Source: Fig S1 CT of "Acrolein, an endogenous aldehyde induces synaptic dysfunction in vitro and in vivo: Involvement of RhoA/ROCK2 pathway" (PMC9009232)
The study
The authors expose primary cultured rat neurons, and living mice and rats, to acrolein, a reactive aldehyde formed by lipid peroxidation and also found in food and polluted air. They examine neurons, synapses, memory and signalling through RhoA and the kinase ROCK2.

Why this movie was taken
It is the control (CT) half of a pair; the companion movie, "Fig S1 Acr", shows acrolein-treated neurons (5 µM according to the text). The cells are primary rat neurons, called cortical in the results, while the culture method describes hippocampal neurons from E18 embryos. No acrolein should be present here. The movie is a single greyscale transmitted-light view, with no fluorescent marker mentioned; the exact optics are not stated for it. It has 15 frames. No clock is printed, and the frame interval and total duration are not given; acrolein treatments elsewhere in the study lasted 24 h. Scale bar 100 µm. The movie has no caption beyond its label.

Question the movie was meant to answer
What do the cell bodies and neurites of neurons cultured without acrolein do over the filmed period, as a baseline for comparison with the treated culture?

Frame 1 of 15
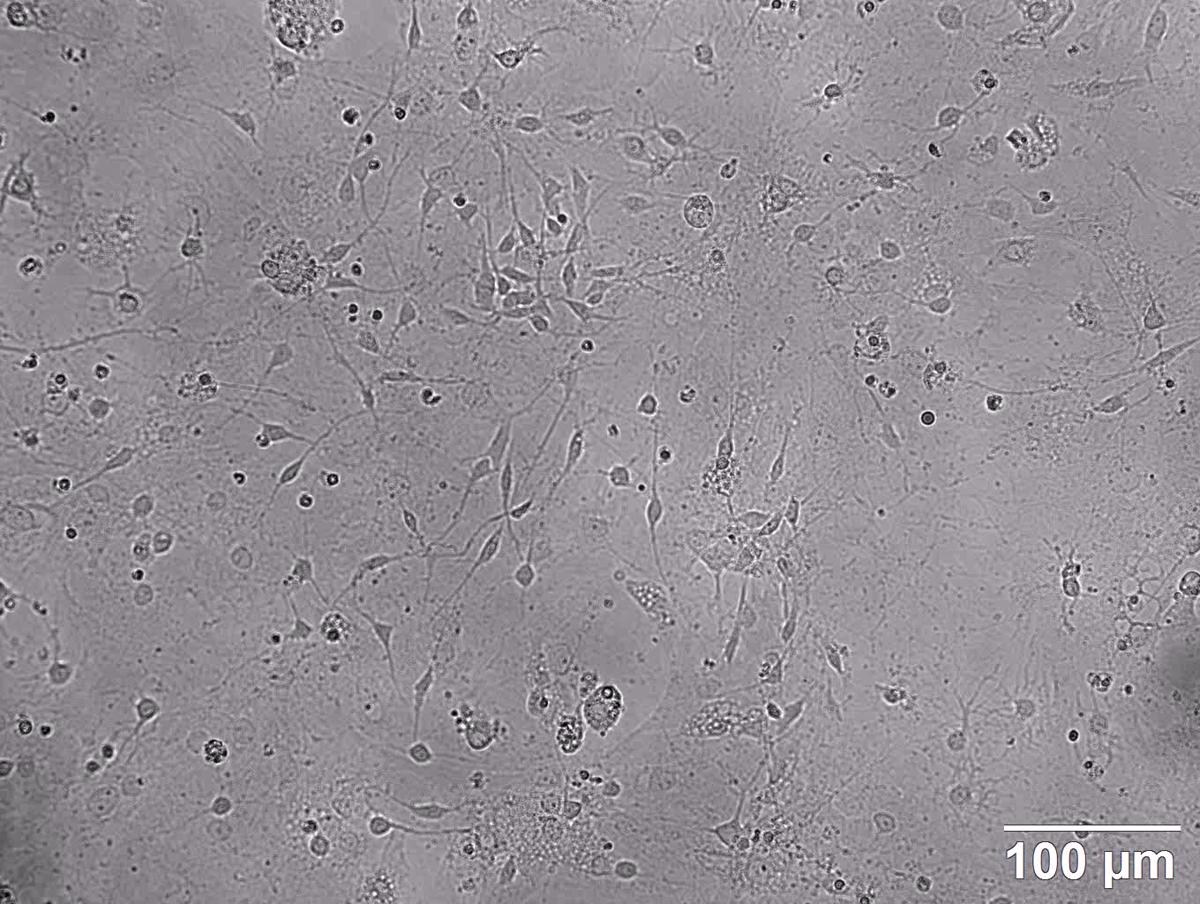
Neurons from embryonic rat brain are living here in a mixed culture, many already polarised: spindle-shaped or multipolar cell bodies, roughly 10–15 µm across, extend thin processes, several of them running long distances and crossing those of neighbours. Microtubules support such neurites along their length, while actin drives exploration at their growth cones. RhoA, acting through ROCK2, raises actomyosin contractility and can make neurites retract, so their length depends on a balance between extension and contraction. The paper asks whether acrolein, which reacts with nucleophilic groups on proteins, upsets that balance; this acrolein-free culture should show how much neurites and somata change without it.

The network starts out established but not pristine. Neurons gather in loose clusters joined by neurites, and smooth, tapered somata suggest that many are intact. Among them lie large, faint, flat cells with pale oval nuclei, probably astrocytes or other glia spread beneath the neurons. Large rounded cells packed with granules and vacuoles may be phagocytes loaded with debris, or degenerating cells; morphology alone cannot decide. Small, dense, round bodies are probably shrunken dead cells, common after dissociating brain tissue. Some death therefore predates the filming, and any later loss must be judged against it.

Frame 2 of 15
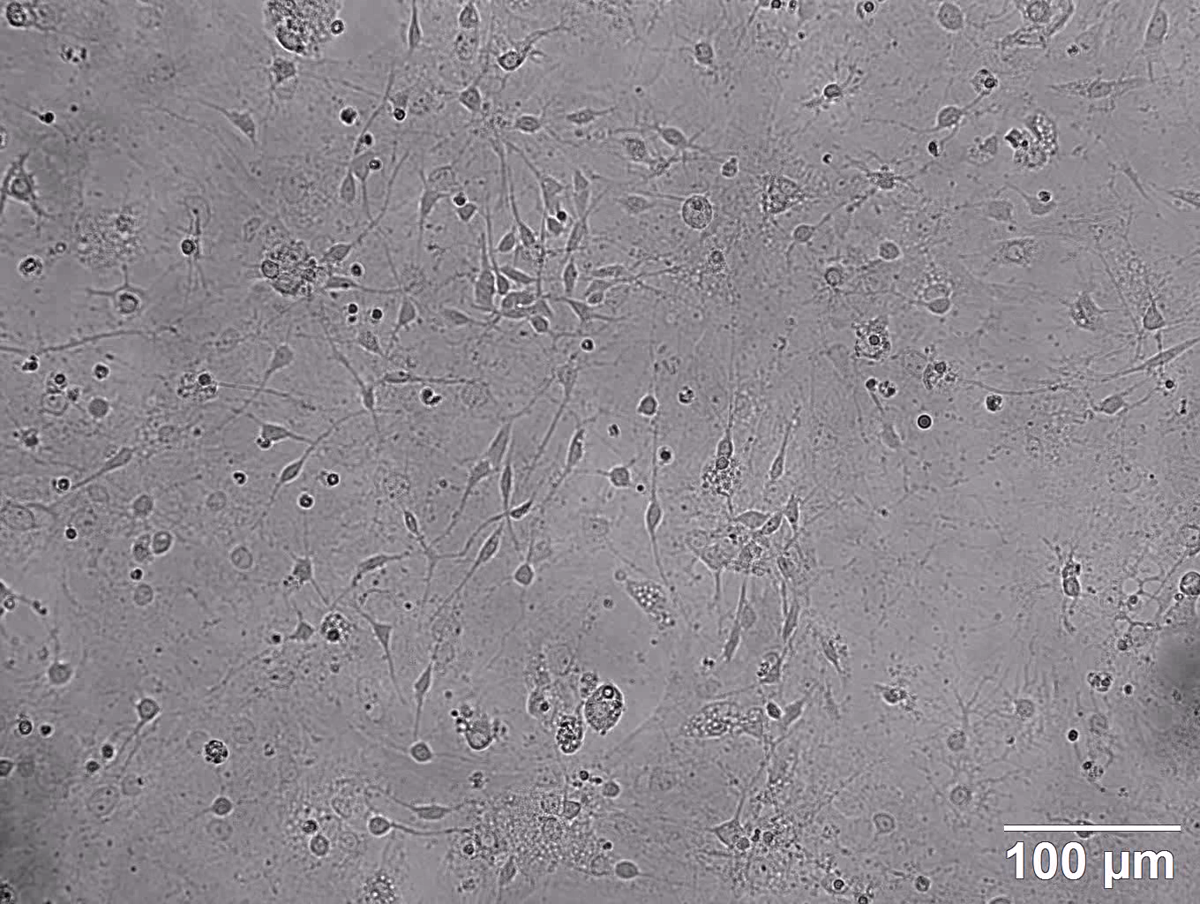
The network is holding its architecture, but one cell has already collapsed, so probable death belongs to this acrolein-free baseline from the first interval. On the left, a multipolar cell, probably a neuron, has abruptly condensed from a soma about 10 µm across with several branches into a smooth, dense sphere nearer 8 µm, with its fine processes still lying around it. Neighbouring cells keep their size and texture, which argues against a focus change. Rapid shrinkage with the arbor left behind suggests apoptosis, in which caspases dismantle cytoskeleton and nucleus, though no death marker confirms it.

Most other somata keep their positions, and the long neurites linking the clusters persist. Where several processes meet below the central group, a small looped stretch of neurite has straightened, probably taking up slack as actomyosin tension rose or an attachment shifted. Nearby, a small rounded neuron shows a clearer process reaching sideways, which may be growth, though a slight focus change could also reveal a thin neurite. Near the right edge, a faint granular cell has become more compact and angular; it could be a motile glial cell, but its identity is uncertain.

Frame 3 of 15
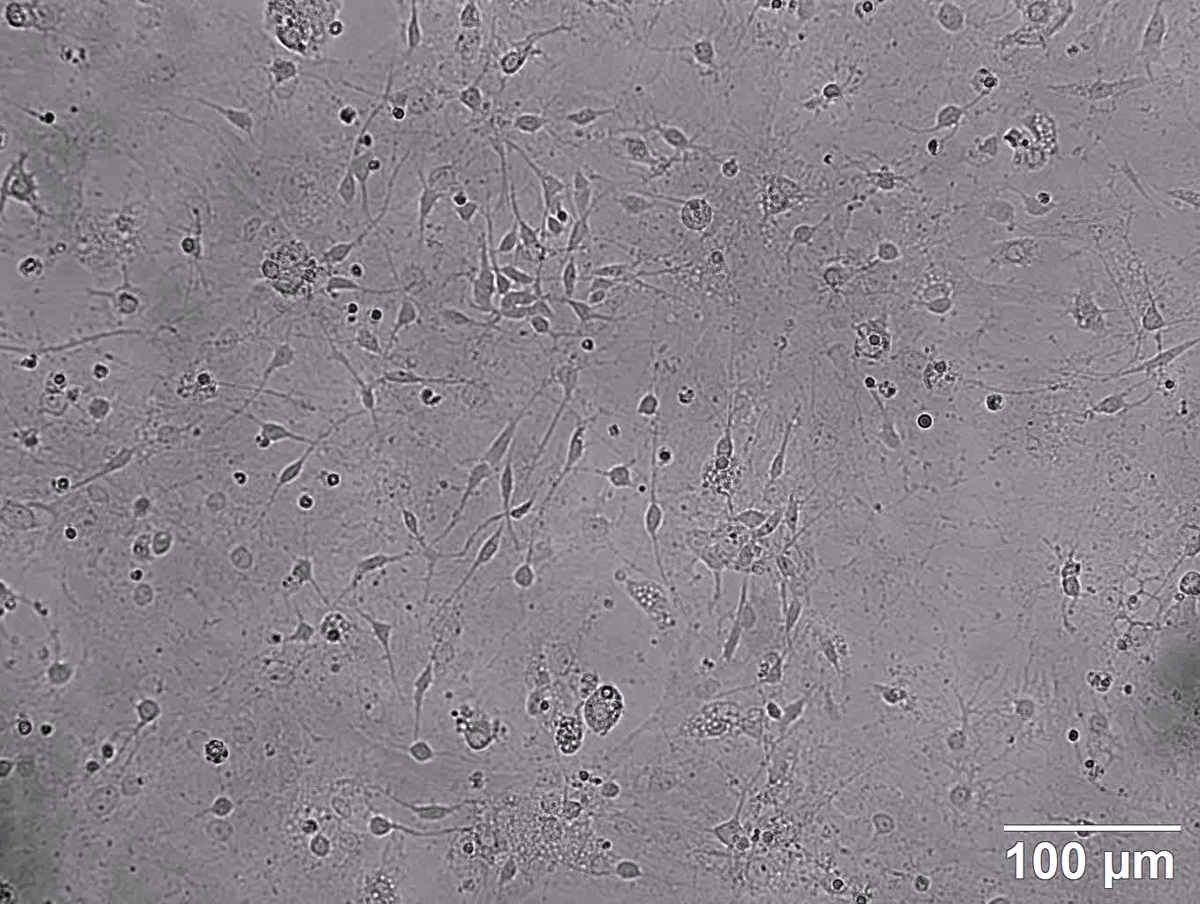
Most of the network is in a quiet stretch, yet a second cell is shrinking and one neurite looks sick. On the left, a smooth rounded cell with no obvious process shrinks from about 10 to 8 µm and darkens, while the round cells around it do not. The multipolar cell that collapsed in the previous interval stays a dense sphere, so that was no passing contraction. Both are probably dying, although transmitted light cannot report caspase activity or membrane integrity.

To the right of the central group, the thin neurite joining an oval soma to a small branched cell carries a row of dense beads, more than at the start. Beading commonly precedes fragmentation, when microtubules fail and transported cargo piles up, but attached debris could look similar. The other long neurites between clusters stay continuous, which probably reflects intact microtubules and adhesions holding against a steady actomyosin pull. The small rounded neuron keeps its sideways process without clear growth.

Right of centre, the vacuoles of a granular cell have rearranged slightly around its dense body. A phagocyte handling engulfed debris could do this, but so could a degenerating cell.

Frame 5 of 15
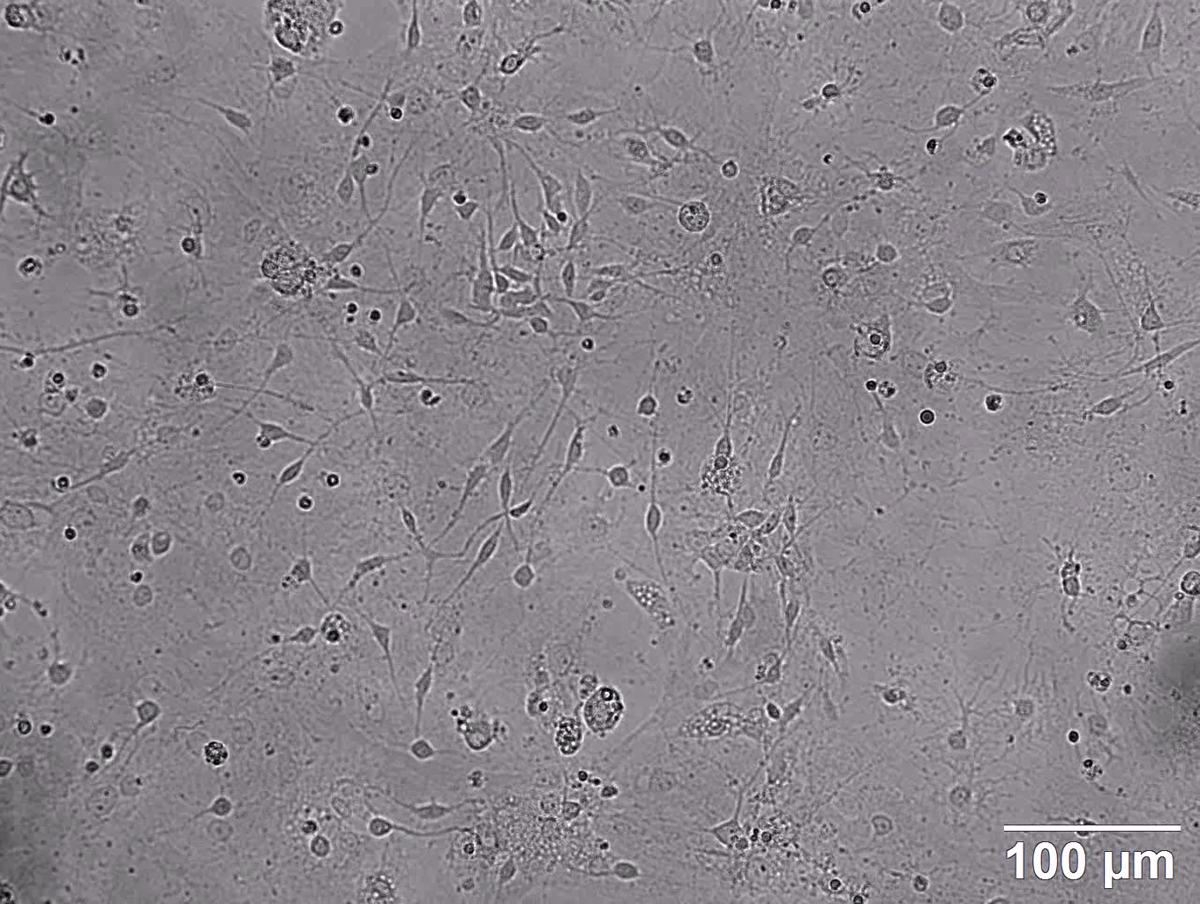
Two more isolated cells collapse while the clustered neurons hold their network. On the left, a second multipolar cell with a ring-like soma and straight processes turns at frame 4 into a dense sphere beside a dark remnant, its processes still in place. At frame 5 a small round cell next to a chain of dense bodies near the lower vacuolated cells also condenses. As before, the abrupt loss of volume in single cells among unchanged neighbours suggests apoptosis without proving it.

Other cells remodel without condensing. A small triangular cell at the lower left loses the process it had sent toward a neighbouring soma and becomes a spindle, probably as that process detached or retracted under actomyosin tension. A triangular neuron at the upper left loses the process at its lower corner and narrows. The granular cell near the right edge now has a smoother body with a process at its tip; repeated reshaping without condensation fits a living, motile cell, probably glial. The vacuolated cell right of the central group becomes more angular around its dense body, which weakly favours an active phagocyte.

The main neurites between clusters stay continuous, so acrolein-free loss is so far a matter of scattered cells.

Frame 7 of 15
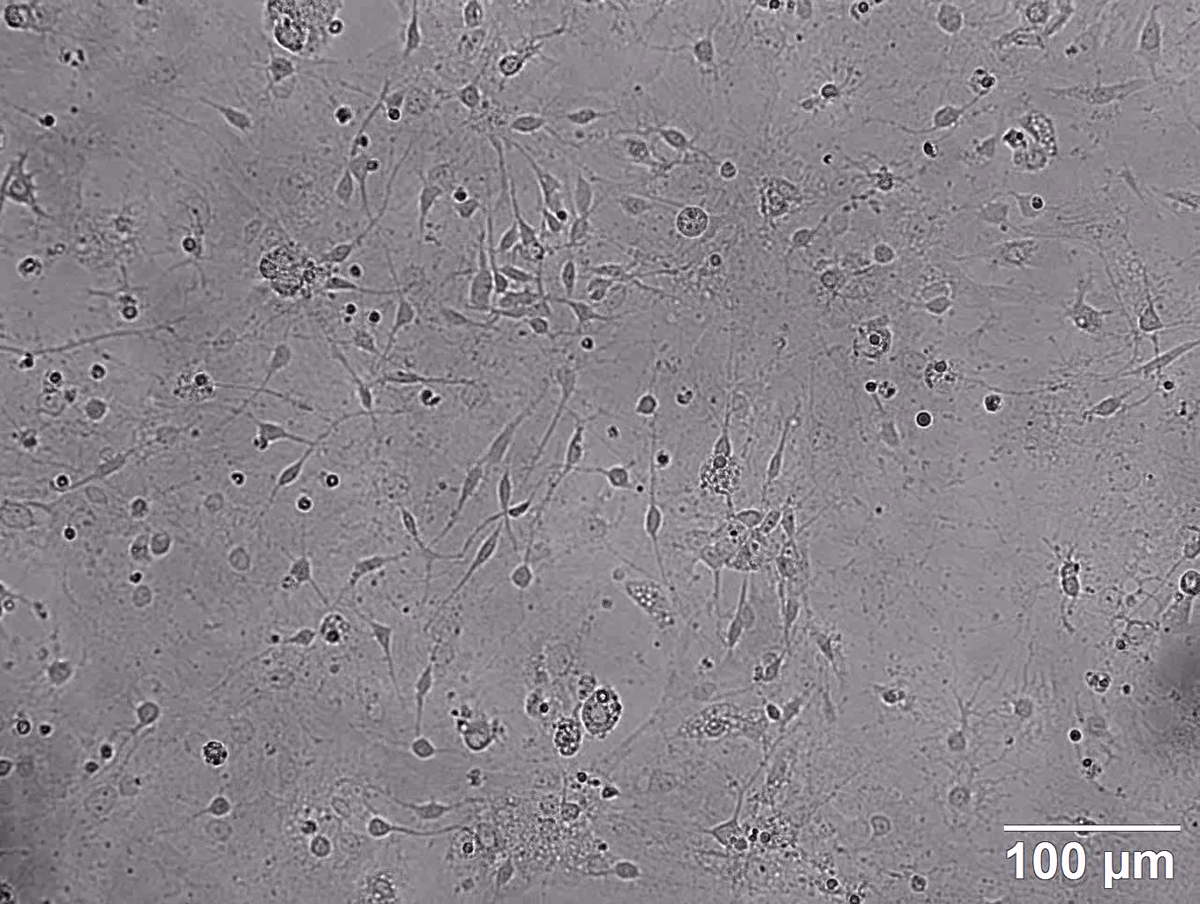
No further cell collapses in this interval, but the earlier losses do not reverse and one neurite is coming apart. The two condensed multipolar cells on the left stay as dense spheres, and the smooth round cell that shrank at frame 3 keeps darkening at its reduced size. Neuron-like cells can recover from shrinkage and nuclear condensation when a stress is removed (PMC10329692), so persistence over several frames matters; here none regains its volume. To the right of the central group, the beads on the thin neurite are larger and shifting out of line, which makes fragmentation likelier than attached debris.

The remodelling cells go on. The granular cell near the right edge keeps its tip and side processes and grows short spikes around a body that stays in place, which requires working actin and adhesions and favours a living glial cell. The vacuolated cell right of centre becomes more nearly round around its dense body, consistent with a phagocyte shifting its edge around ingested material, though digestion itself is not visible.

The other long neurites stay continuous and the small rounded neuron keeps its sideways process. Without acrolein, most neurons stay stable beside irreversible losses in a few cells.

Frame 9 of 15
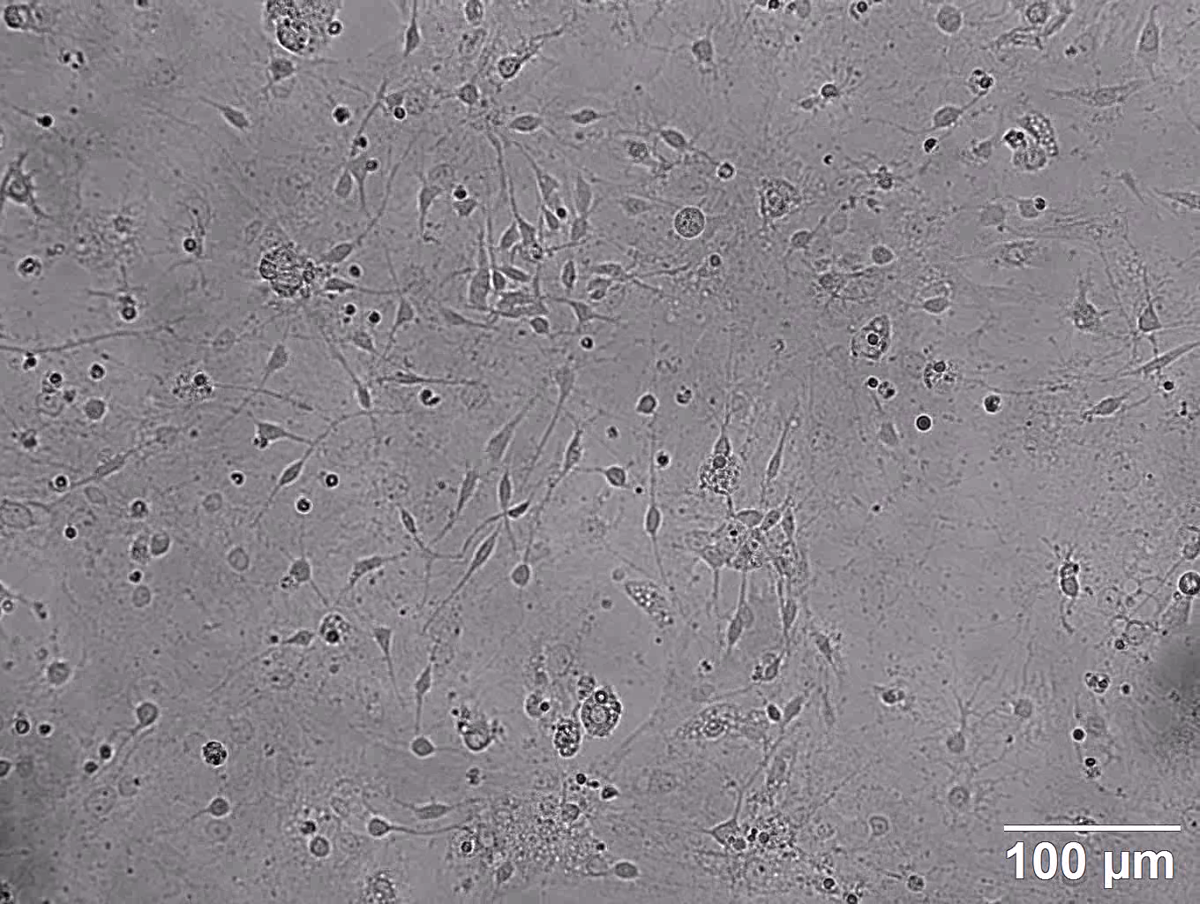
Neurites are now withdrawing from some isolated neurons, although the network in the central groups persists. At the lower left, a triangular neuron loses the process at its upper corner, leaving a straight, blunt edge while its opposite process remains; retraction after a lost adhesion is the simplest explanation, with local degeneration possible. Below the central group, two somata that touched end to end have parted: the lower one has crept about 6 µm along its own process since frame 5, and a gap now separates them. Such a slide probably needs actomyosin tension behind or traction ahead. To the right of the central group, the beaded neurite has broken up, leaving displaced fragments between its oval soma and the shrunken branched cell it reached.

The vacuolated cell right of centre has drawn out into a smoother, tall, pointed form around the same dense body, reversing the recent rounding. That favours a living cell moving its actin-rich edge, probably a phagocyte, though its identity is unproven. A rounded cell above it has lost its ring-like outline and looks low and irregular among fine processes, which could be spreading or loss of soma volume.

No further soma condenses, and the main long neurites stay continuous.

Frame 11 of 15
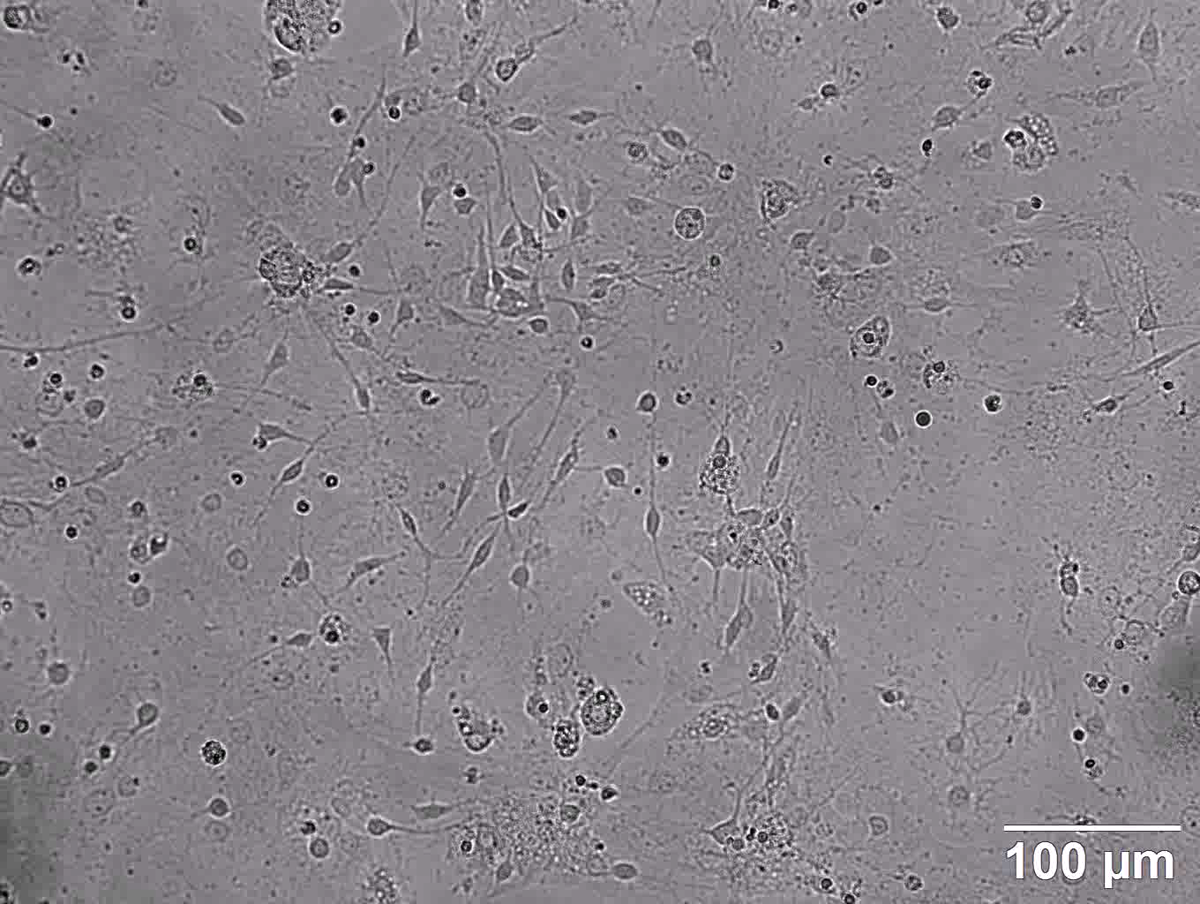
Cell loss comes in a burst here: five cells condense within two frames. At frame 10, one of two touching rounded cells on the left abruptly becomes a small, dense, irregular body while its partner persists, and the soma at the foot of a long descending neurite shrinks and darkens, losing its fine side processes while the long neurite remains. At frame 11, three more follow: a smooth rounded cell near the upper edge, a spindle-shaped neuron near the right edge, and a rounded soma beside the branched neuron at the lower right. Measured somata contract from roughly 10 to 8 µm while their neighbours keep their size, which argues against focus. This suggests apoptosis, though no death marker confirms it. The near-coincidence could be chance, a longer gap between frames, or a shared stress such as changing medium; the movie cannot tell.

Motility continues beside the losses. A spindle neuron below the central group has slid some 9 µm along its process, thinning and beading the stretch behind it. The vacuolated cell right of centre keeps its drawn-out shape with a blunter tip, and the star-shaped cell keeps its processes. The main long neurites remain continuous, but video compression now hides the faintest ones.

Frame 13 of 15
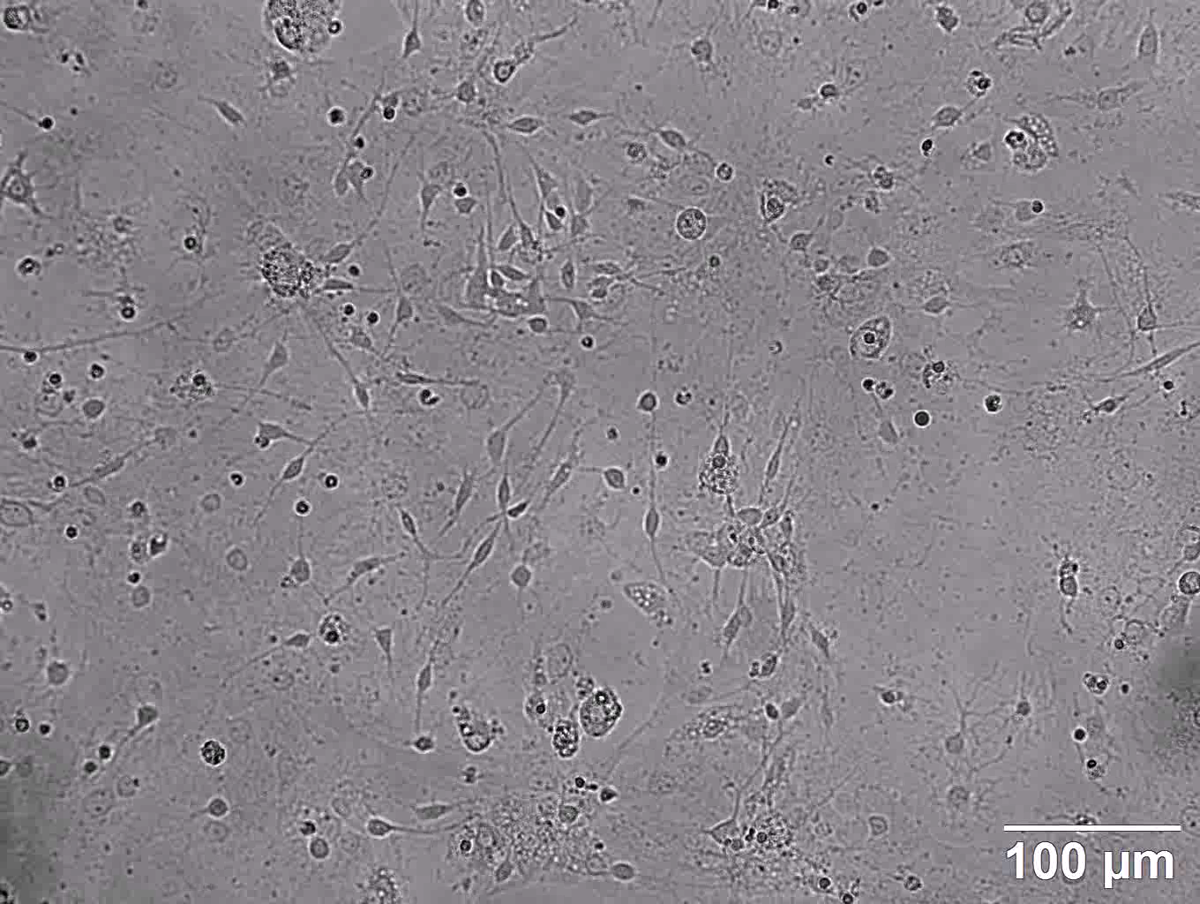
Scattered losses continue to accumulate, while the clustered neurons keep their network. At the lower left, a round soma that had kept its size shrinks abruptly from about 11.5 to 10 µm and turns dark and angular, its forked neurite still attached. Two other somata darken and contract at the same time, one just below the large granular aggregate at the top and a faint one beside the central group. Cells that condensed around frames 10 and 11 do not regain volume, which makes a passing contraction unlikely and favours death, though apoptosis remains unproven. The surviving neurites show that a soma can shrink well before its processes visibly break.

Below the central group, the sliding spindle neuron has moved on roughly another 8 µm toward the meeting point of several neurites, and its trailing stretch is frayed. This is translocation by an otherwise intact cell, probably pulled by actomyosin or by the neurite ahead.

Right of centre, the vacuolated cell has smoothed into an oval around its dense body. In a granular triangular cell above and to its left, a dense round body forms within the lower half while the pale outline persists; ingested material or its own condensing soma could explain this. The star-shaped cell keeps its processes.

